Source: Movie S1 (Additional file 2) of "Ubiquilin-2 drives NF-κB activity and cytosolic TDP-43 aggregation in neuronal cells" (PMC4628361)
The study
The authors overexpress human Ubiquilin-2 (UBQLN2), a protein of the ubiquitin-proteasome system linked to ALS and frontotemporal dementia, as wild type or with the ALS-linked mutation P497H, in cultured mouse neuroblastoma cells (Neuro2A). They examine protein inclusions, stress signalling and cell survival.

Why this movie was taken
It is part of the description of the inclusions formed by UBQLN2. A live Neuro2A cell was transfected with Flag-eGFP-tagged human UBQLN2 P497H under a CMV promoter. Green is the GFP-tagged UBQLN2; the paper calls the bright green spots inclusions or aggregates. It is a single fluorescence panel following one cell, with no other marker. Filming began 24 h after transfection and lasted about 2 h. The caption gives one picture per minute, the methods one every 2 min; the file has 116 frames, which fits the caption better. No clock or scale bar is visible in the first and last frames.

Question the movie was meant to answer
How do the UBQLN2 inclusions in a living cell behave over about two hours, in position, number, size and shape, if they change at all?

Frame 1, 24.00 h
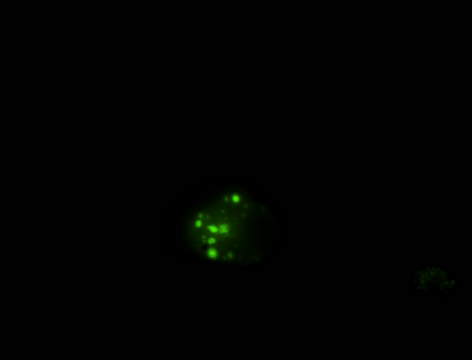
UBQLN2 is a shuttle: its UBA domain binds ubiquitin chains and its UBL domain docks on the proteasome, while the STI1-like regions between them bind chaperones and other UBQLN2 molecules. P497H lies in the proline-rich PXX repeat and, in other work, is linked to impaired clearance and altered self-assembly. Purified UBQLN2 can also condense into liquid-like droplets, so the movie can probe whether these inclusions move, fuse and exchange material or sit as stiff deposits.

After 24 h of CMV-driven expression, this Neuro2A cell has already split its tagged UBQLN2 into a dilute cytosolic pool, seen as a weak haze, and concentrated inclusions, about half a dozen large ones among many faint small ones. Several large inclusions are round, as surface tension would make them, but the central pair is irregular and one looks lumpy, perhaps a cluster of smaller bodies or material that relaxes slowly. The inclusions crowd one side of the cell; the dim, smooth opposite side is probably the nucleus, though no marker confirms it. A small dark gap beside the lowest large inclusion may be a vacuole excluding the protein. The distant cell's faint puncta could be low expression or autofluorescence. One frame cannot tell growth from steady state.

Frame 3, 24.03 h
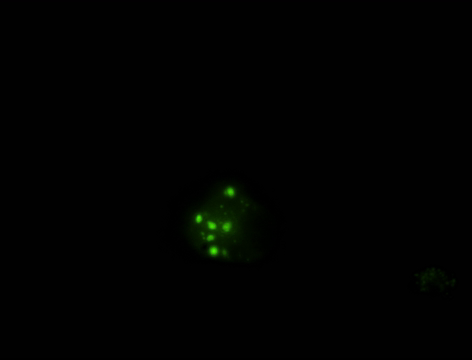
The inclusions are mobile, and at least one pair seems to merge within two minutes. The small satellite beside the inclusion at the nucleus-free edge first touches it, then is no longer separate, leaving one slightly elongated body. That is what liquid-like coalescence would look like, though one body passing over the other in depth could mimic it. At the cell's top, another small satellite closes on its large round neighbour but remains a visible bump, so the two are in contact, not clearly fused.

The central pair instead moves apart, so these were neighbours and not one joined mass. The lumpy member becomes more compact, which could be slow relaxation or rotation.

The distant cell stays put, so this is real movement. The upper inclusion travels outward as that margin bulges, so cell shape change and cytoplasmic flow probably carry some of the inclusions. Their differing directions suggest local flow or cytoskeletal forces too; nothing here identifies motors.

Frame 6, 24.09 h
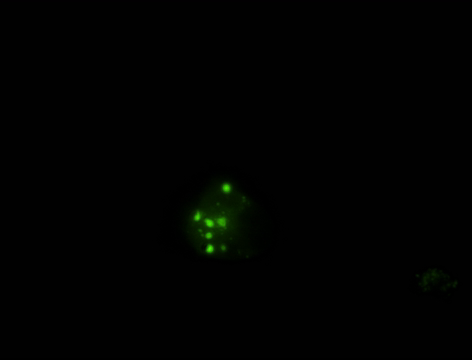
The inclusions now behave more like soft, cohesive droplets, though not all alike. The upper inclusion absorbs the satellite touching it: the bump is gone within about a minute, and the body stays round. The elongated inclusion below the central pair also rounds up over two to three minutes. Both fit surface tension acting on a viscous liquid, although rotation or overlap in depth could contribute.

The inclusion at the nucleus-free edge first becomes compact, then grows a tapered projection. A second body may be docking or re-emerging from behind it, or local force may be stretching it, so the earlier merger there is less certain than I suggested. The dark, vacuole-like gap reaches the lowest inclusion, whose near side becomes notched; it either presses into soft material or overlies it.

The central pair draws closer again without merging. Its inner member becomes angular instead of rounding, suggesting a cluster, stiffer material or constraint by neighbouring structures. Most of the large inclusions drift together toward the cell's upper, nucleus-free side, probably with the cytoplasm or whole cell.

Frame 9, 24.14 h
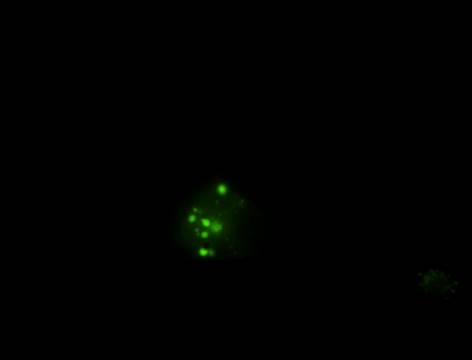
The lowest inclusion now behaves as if soft: as the dark, vacuole-like body travels around its upper side, the inclusion bends into a crescent within a minute, then becomes compact again, keeping a shallow notch, as that body moves on. A UBQLN2-excluding vesicle pressing into a deformable condensate would do this. However, the inclusion's total fluorescence also falls by about a fifth while it is a crescent and returns afterwards; pushing material aside in the image plane should conserve it. Some of the inclusion is therefore probably also masked by a refractile body or tipped out of focus, so the indentation is suggestive and not proven. The fainter neighbour then reaches this inclusion, in contact but not mixed.

At the nucleus-free edge, the tapered projection separates as a small body and the larger part rounds up. This is either fission or the parting of two bodies that had only adhered or overlapped, so the early merger there was not stable and may not have been one.

The inner central inclusion touches its partner but spreads into a dimmer, granular patch, probably a loosening cluster or one leaving focus, rather than dissolving.

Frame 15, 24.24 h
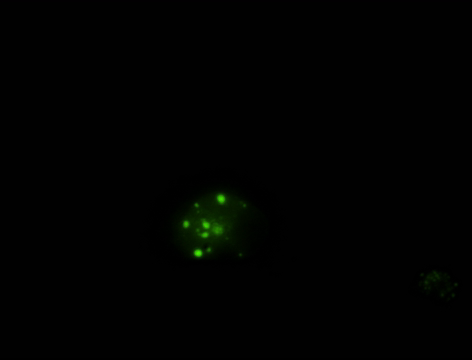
The cell changes shape, and its inclusions are carried along: the bulge at the top flattens into a dome and the upper inclusion moves inward with it, while the inclusions at the nucleus-free edge and bottom shift toward that edge. The cell is not simply rounding up, because its lower margin draws in between the lowest inclusion and the presumed nucleus as the top retracts. Opposite movements in one cell argue against simple drift and fit local changes in cortical tension redistributing cytoplasm, though actomyosin is a guess here.

The lowest inclusion loses its notch and rounds up within about two minutes as the vacuole-like body leaves its side, then stays round. This recovery supports a soft, cohesive body, though the departing vesicle may simply have uncovered it. Its small neighbour detaches without mixing and stays beside the dark body, so contact alone does not ensure fusion; a surface barrier, stiffer material or a difference in depth could prevent it.

The bright central inclusion stretches, then becomes compact with a fainter fragment beside it, possibly fission or a separating neighbour. The granular patch persists, which favours a loose cluster over rapid dissolution.

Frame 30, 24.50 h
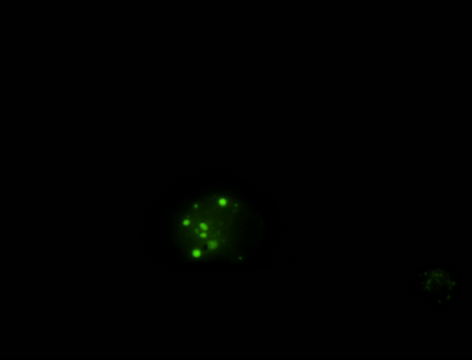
The lowest inclusion now takes up the small neighbour that had stayed beside the vacuole-like body, the clearest coalescence so far. The neighbour is still separate at 24.28 h. By 24.33 h it is replaced by a horn on the inclusion's upper side, and by 24.38 h the inclusion is round. The neighbour does not reappear through 24.50 h, which makes simple overlap less likely. Their earlier contact without mixing therefore reflected a delay, perhaps a barrier or the intervening vesicle, and not a lasting inability to fuse.

The bright central inclusion joins its fainter fragment into one smooth oval but stays elongated for at least ten minutes, and does not fuse with its close partner. Slower relaxation would suggest stiffer material, though surrounding structures could hold its shape.

The granular patch looks smoother and then moves quickly, after about 24.42 h, to the vacuole-like body. It could be a consolidating cluster or an out-of-focus inclusion; its travel as a unit argues against dissolution.

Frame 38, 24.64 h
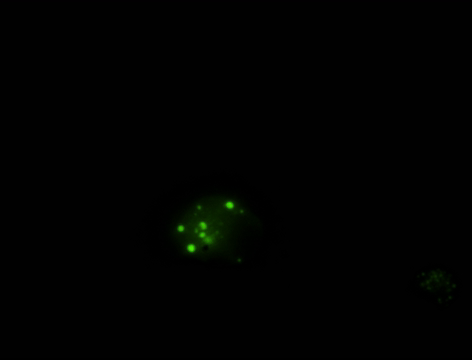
The vacuole-like body now meets the dim patch much as it met the lowest inclusion: between about 24.56 and 24.59 h the patch forms a crescent around it, then by 24.61 h pulls clear as a diffuse mass. The patch probably behaves as a soft, loosely packed assembly that bends around a UBQLN2-excluding vesicle, though a vesicle overlying part of an out-of-focus patch could look similar. It ends up against the lower central inclusion without visibly merging, and it never regains a sharp round outline, unlike the lowest inclusion.

The inclusion at the nucleus-free edge, already nearly round, stays round as it moves, consistent with surface tension, while the lower central one stays slightly oval. The bright central inclusion stays elongated and looks slightly two-lobed at the end, so its earlier joining may be incomplete.

The upper inclusion travels along the margin toward the presumed nucleus, the edge inclusion moves outward and down, and the lowest moves outward and up. These paths do not fit rigid rotation, so local flow or deformation probably carries them. The large inclusions stay distinct, with no new fusion among them.

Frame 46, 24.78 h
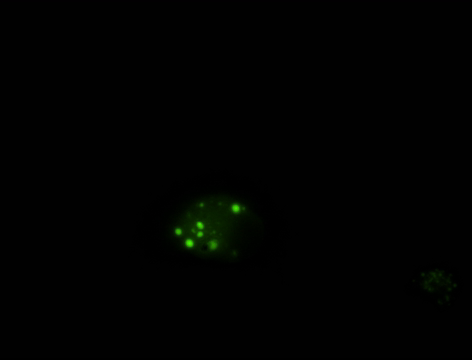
The dim patch behaves as a cohesive, deformable body. It leaves the lower central inclusion without mixing, caps the vacuole-like body by 24.70 h, thins into a crescent that swings to the nuclear side by 24.73 h, then gathers into a fairly compact mass beside it by 24.77 h. This second wrapping and recovery fits soft UBQLN2 material pressed against, or weakly wetting, a vesicle that excludes it. A cup-shaped body turning in depth remains possible, and the patch loses about a fifth of its fluorescence while cupped, so masking or defocus contributes. Its rounder outline weakens my loose-cluster reading; much of the earlier blur may have been defocus.

The bright central inclusion stays a smooth oval, so the two-lobed look was not a lasting split, yet it still neither rounds up nor joins its partner. Stiffer material or confinement could explain this.

The upper inclusion continues along the margin toward the presumed nucleus and closes on a small satellite, without visible fusion so far. The small body at the lower margin, beside the presumed nucleus, moves inward and blurs, probably leaving focus rather than dissolving. The large inclusions do not change in number.

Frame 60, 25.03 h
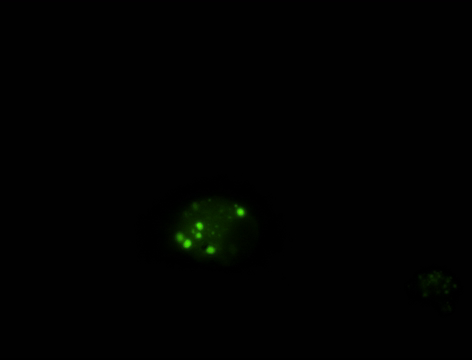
Contact between large inclusions again does not lead to prompt fusion. The edge inclusion moves to the lowest one, touches it by about 24.90 h, and the two stay paired but distinct for some eight minutes. The edge inclusion also broadens and dims, probably leaving focus, so they may overlap at different depths; a surface barrier or stiffer material would also keep them separate.

The former dim patch becomes a bright, compact oval beside the vacuole-like body by 24.94 h. It is therefore most likely an ordinary cohesive inclusion returning to focus, and my loose-cluster reading was probably wrong, although some compaction could contribute.

The upper inclusion most likely does not absorb its satellite. The small body docks as a bump on the nuclear side from 24.80 to 24.85 h, shifts across the inclusion to its outer side by about 24.89 h, and is a bump on the side away from the nucleus by 24.97 h, separating by 25.03 h. One satellite sliding over or around the inclusion explains this continuous path better than fusion followed by a new arrival. Contact is thus not enough for coalescence, or the two were at different depths.

The bright central inclusion is somewhat rounder at the end, consistent with slow relaxation or rotation, and still separate from its partner.

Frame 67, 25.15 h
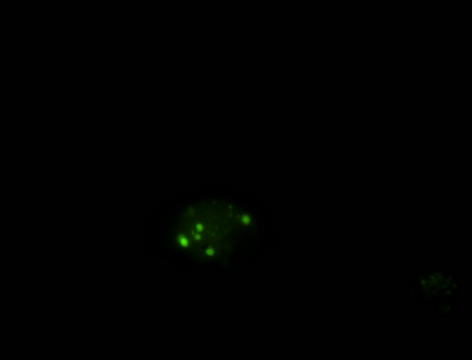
The paired inclusions at the nucleus-free edge are now closing into one outline, possibly the start of fusion between two large bodies. The brighter partner swings its long axis toward the dimmer one by 25.04 h. The gap between them then disappears, and the dimmer body shrinks to a shoulder by 25.15 h. A viscous neck drawing two condensates together would look like this, after more than ten minutes of contact without joining. However, the bright core and dim cap have not evened out, so one body sliding over the other at a different depth is equally possible.

The upper inclusion moves farther along the nuclear flank and leaves its satellite behind, while another small body briefly touches its inner side and is separate again by 25.15 h. Docking therefore need not lead to fusion. Its broader, softer outline is probably defocus, not growth.

The central pair stays separate, and the former dim patch remains compact beside the vacuole-like body, with only small shape changes.

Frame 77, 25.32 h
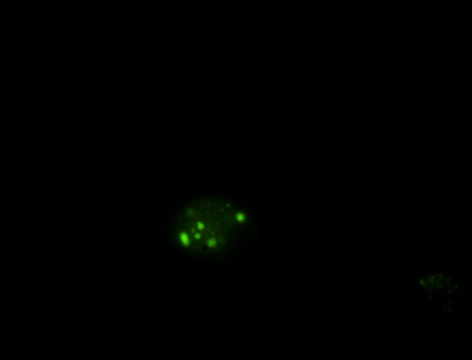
The inclusion beside the vacuole-like body again yields and recovers: it is a thin crescent by 25.18 h, half-filled at 25.20 h and compact by 25.23 h, as the dark body shifts to its outer side. This third wrapping supports soft UBQLN2 material indented by a vesicle, although a cup turning in depth would look similar. It then turns dimmer and angular, probably partly through defocus, so recovery to a sphere is incomplete.

The edge pair looks like one round body from 25.18 to 25.20 h, then lengthens steadily and is elongated, with a hint of two lobes, by 25.32 h. A completed, relaxed fusion should not re-elongate unless pulled, so the round phase was more likely a joined or stacked doublet seen nearly end-on. This weakens my suggestion of fusion.

The upper member of the central pair gains a notch that persists from about 25.27 h, perhaps from a small vesicle or local constraint, and still does not join its partner. The upper inclusion sharpens without splitting, supporting defocus as the cause of its earlier broadening.

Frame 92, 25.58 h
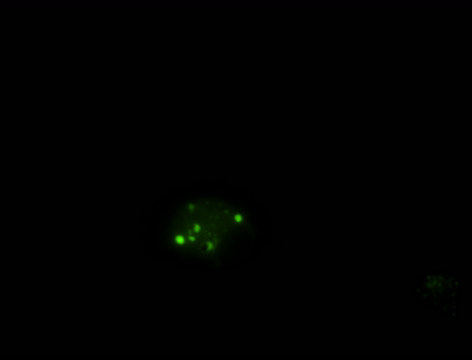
The edge doublet has now probably joined into one UBQLN2 body, but it has not settled into a sphere. It shortens from an elongated form to a compact one by 25.36 h and then stays single and bright for about thirteen minutes, with no lobes or gap. It looks nearly round at 25.41 h and 25.44–25.46 h, yet is oval again from 25.48 h, about a third longer than wide near 25.55 h, and its long axis turns through at least a right angle by 25.58 h. A slowly relaxing, joined body seen from changing sides as it tumbles would do this. The absence of any gap favours fusion, but two bodies stuck together without mixing are not excluded, and the moments of roundness cannot be read as the time fusion took.

The inclusion beside the vacuole-like body becomes cupped, fills out by 25.50–25.53 h, then is cupped again at 25.58 h, with a faint rim around the dark body. Its fluorescence drops by about a quarter in the last minute as the cup opens, so a cup turning or a refractile body covering part of it is at least part of the cause, alongside soft material partly wetting a vesicle.

The lower central inclusion stretches into a bar and ends bent, while its partner keeps its notch; local forces or stiffer material probably prevent rounding. The small body under the top margin on the nucleus-free side, blurred since about 25.0 h, persists, so it had left focus rather than dissolved; the one beside the presumed nucleus at the lower margin is no longer discernible.

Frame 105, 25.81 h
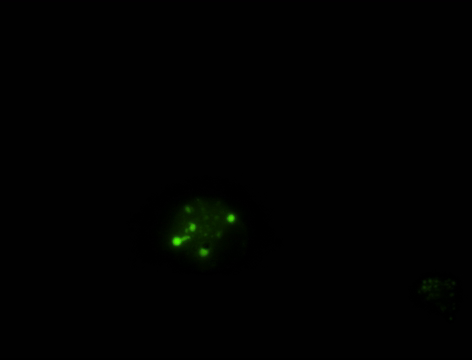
The edge body and the lower central inclusion now join, but without rounding into one. The edge body is itself nearly round by 25.63–25.70 h. The central inclusion is separate at 25.65 h, touches by 25.70 h, and is then drawn into a narrow arm as the edge body moves away from its far end; the arm is straighter and continuous with the edge body by 25.77 h and still extended at 25.81 h. A fluid bridge probably formed, and surface tension should pull the arm in; its persistence for several minutes suggests viscous or partly gelled material, or a far end tethered to cytoskeleton or membrane. Contact without mixing, seen in projection, is not excluded.

The inclusion beside the vacuole-like body becomes a thin, dim ring around it at 25.65 h, about one and a half times as wide as the compact inclusion, then a crescent on its far side from the nucleus-free top by 25.70 h, and a compact, notched body by 25.81 h. A ring fits UBQLN2 material enclosing a vesicle or a cup viewed end-on, and its fluorescence is about a third lower than in the compact state, so turning in depth and defocus deserve more weight than I gave them in the earlier wrappings; the refilling still favours soft material.

The small body under the top margin on the nucleus-free side sharpens again, as defocus predicted.

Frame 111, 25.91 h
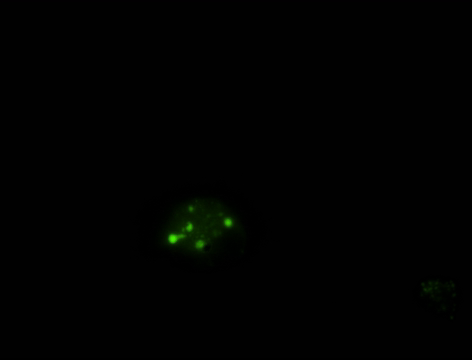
The edge body and its narrow arm still look like one attached UBQLN2 structure, and the arm now seems to be held at its far end. The edge body moves outward, but the upper central and upper inclusions, which are not attached to it, travel nearly as far the same way, so most of this shared movement is the cell shifting. Relative to the upper central inclusion the arm's tip barely changes place, while the edge body swings toward the top margin by about half its own diameter and partly back; this lays the arm nearly flat by 25.86 h and then tilts it again. A tip caught in the surrounding cytoplasm, perhaps on cytoskeleton or membrane, would explain the pivoting, and why the arm has shortened only slightly after about eight minutes of apparent continuity. Viscous or partly gelled material would also slow retraction. The edge body stays round.

The inclusion beside the vacuole-like body is cupped at 25.83 h, fuller by 25.86 h, cupped again at 25.88 h and compact by 25.91 h, its hollow following the dark body from its upper to its nuclear side. The dark body stays plainly visible when the notch is shallow, and reopening the cup costs only about a tenth of the fluorescence, so soft deformation is a good explanation for this cycle, although turning of the pair is not excluded.

The upper central inclusion keeps its notch, another sign of slow or constrained relaxation.

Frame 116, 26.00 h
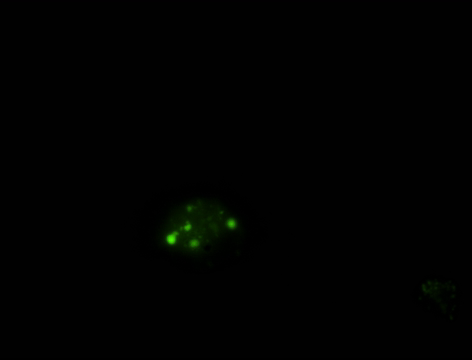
The arm on the edge body is probably being drawn in at last. Its tip, steady beside the upper central inclusion until about 25.93 h, then withdraws; the arm bends by 25.97 h and swings toward the upper central inclusion as a stubby projection by 26.00 h, about two-thirds of its greatest length. Release of a held tip followed by slow retraction fits viscous UBQLN2 material joined to a larger, rounder body, but the swing means that tilting in depth could explain part of the shortening. The fusion is still incomplete about 18 minutes after contact.

The inclusion beside the vacuole-like body comes away from it by 25.95 h and loses its notch, staying compact as the gap widens. The two are therefore separable, which argues against strong or permanent wetting and supports a reversible indentation, though turning is not excluded. The upper central inclusion still keeps its notch.

Over two hours, this cell's inclusions have moved, deformed and sometimes merged, while others stayed apart or irregular. This suggests soft condensates with differing or constrained relaxation; material exchange was not measured.

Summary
UBQLN2 is a shuttle between ubiquitinated cargo and the proteasome, and purified UBQLN2, including P497H, can condense into droplets (PMC10933299). By 24.00 h this cell had divided its tagged P497H protein between a dilute cytosolic haze and about six large inclusions plus small ones, mostly to one side of the presumed nucleus. The inclusions then moved in differing directions as the cell changed shape, so local flow or cytoskeletal forces probably carried them. The lowest inclusion formed a crescent around a dark, vacuole-like body near 24.10–24.12 h, recovered by 24.24 h, and apparently absorbed a small neighbour by 24.38 h. Another inclusion repeatedly cupped that dark body from about 24.6 h and had separated from it by 25.95 h. The edge and lowest inclusions met near 24.90 h and probably became one body by 25.36 h, though it kept turning oval until about 25.6 h. A central inclusion joined this body around 25.70–25.77 h as a stretched arm and remained a short projection at 26.00 h. The inclusions thus behaved as soft, cohesive bodies, but with uneven fusion and relaxation.

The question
The movie answers this partly. Changes in position are clear: the upper inclusion travels along the margin to the nuclear flank (24.24, 24.78, 25.58 and 26.00 h). Number probably falls, from about six large bodies at 24.78 h to five at 25.58 h and four at 26.00 h if the projection counts as joined. Merging enlarges some inclusions; growth from the dilute pool cannot be judged, because defocus alters apparent size and brightness. Shape changes clearly in projection, including notching, cupping, stretching and rounding (cup at 25.58 h, compact at 26.00 h). True fission and dissolution are unproven. One cell, one focal plane and no wild-type comparison mean that none of this can be assigned to P497H.

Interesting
First, fusion is slow to start and slow to finish. The edge pair touched for about fifteen minutes before sharing one outline, and the joint body still changed between round and oval until it looked steadily near-round at about 25.63–25.70 h. A surface barrier, perhaps adsorbed protein or membrane, could delay the start, and viscous material the rounding; a satellite that slid past the upper inclusion shows that contact need not end in fusion. I am moderately confident of the delay, less of its cause. Fast three-dimensional imaging with a membrane dye, or two-colour UBQLN2 to follow mixing, would test it.

Second, inclusions become hollowed beside a UBQLN2-excluding body and separate from it later. This could be reversible wetting of a vesicle or simple mechanical pressing. I am fairly confident of the association, but several hollowed stages also lose about a fifth to a third of their fluorescence, so turning, defocus or optical masking contributes. Endolysosomal or lipid-droplet markers and correlative electron microscopy would identify the partner.

Third, inclusions in one cytoplasm differ: some rounded in minutes, while the upper central inclusion stayed irregular and the late arm persisted, its tip apparently held in place until about 25.93 h. They may differ in age, cargo or confinement; confidence is moderate to low. Irregular shape alone does not show stiff material: in HEK293 cells only the P506T mutant showed a clear link between irregular granules and reduced photobleaching recovery, and P497H granules had a mobile fraction similar to wild type (PMC10933299). Photobleaching recovery per inclusion, ubiquitin and p62 markers, and cytoskeletal drugs would separate these.

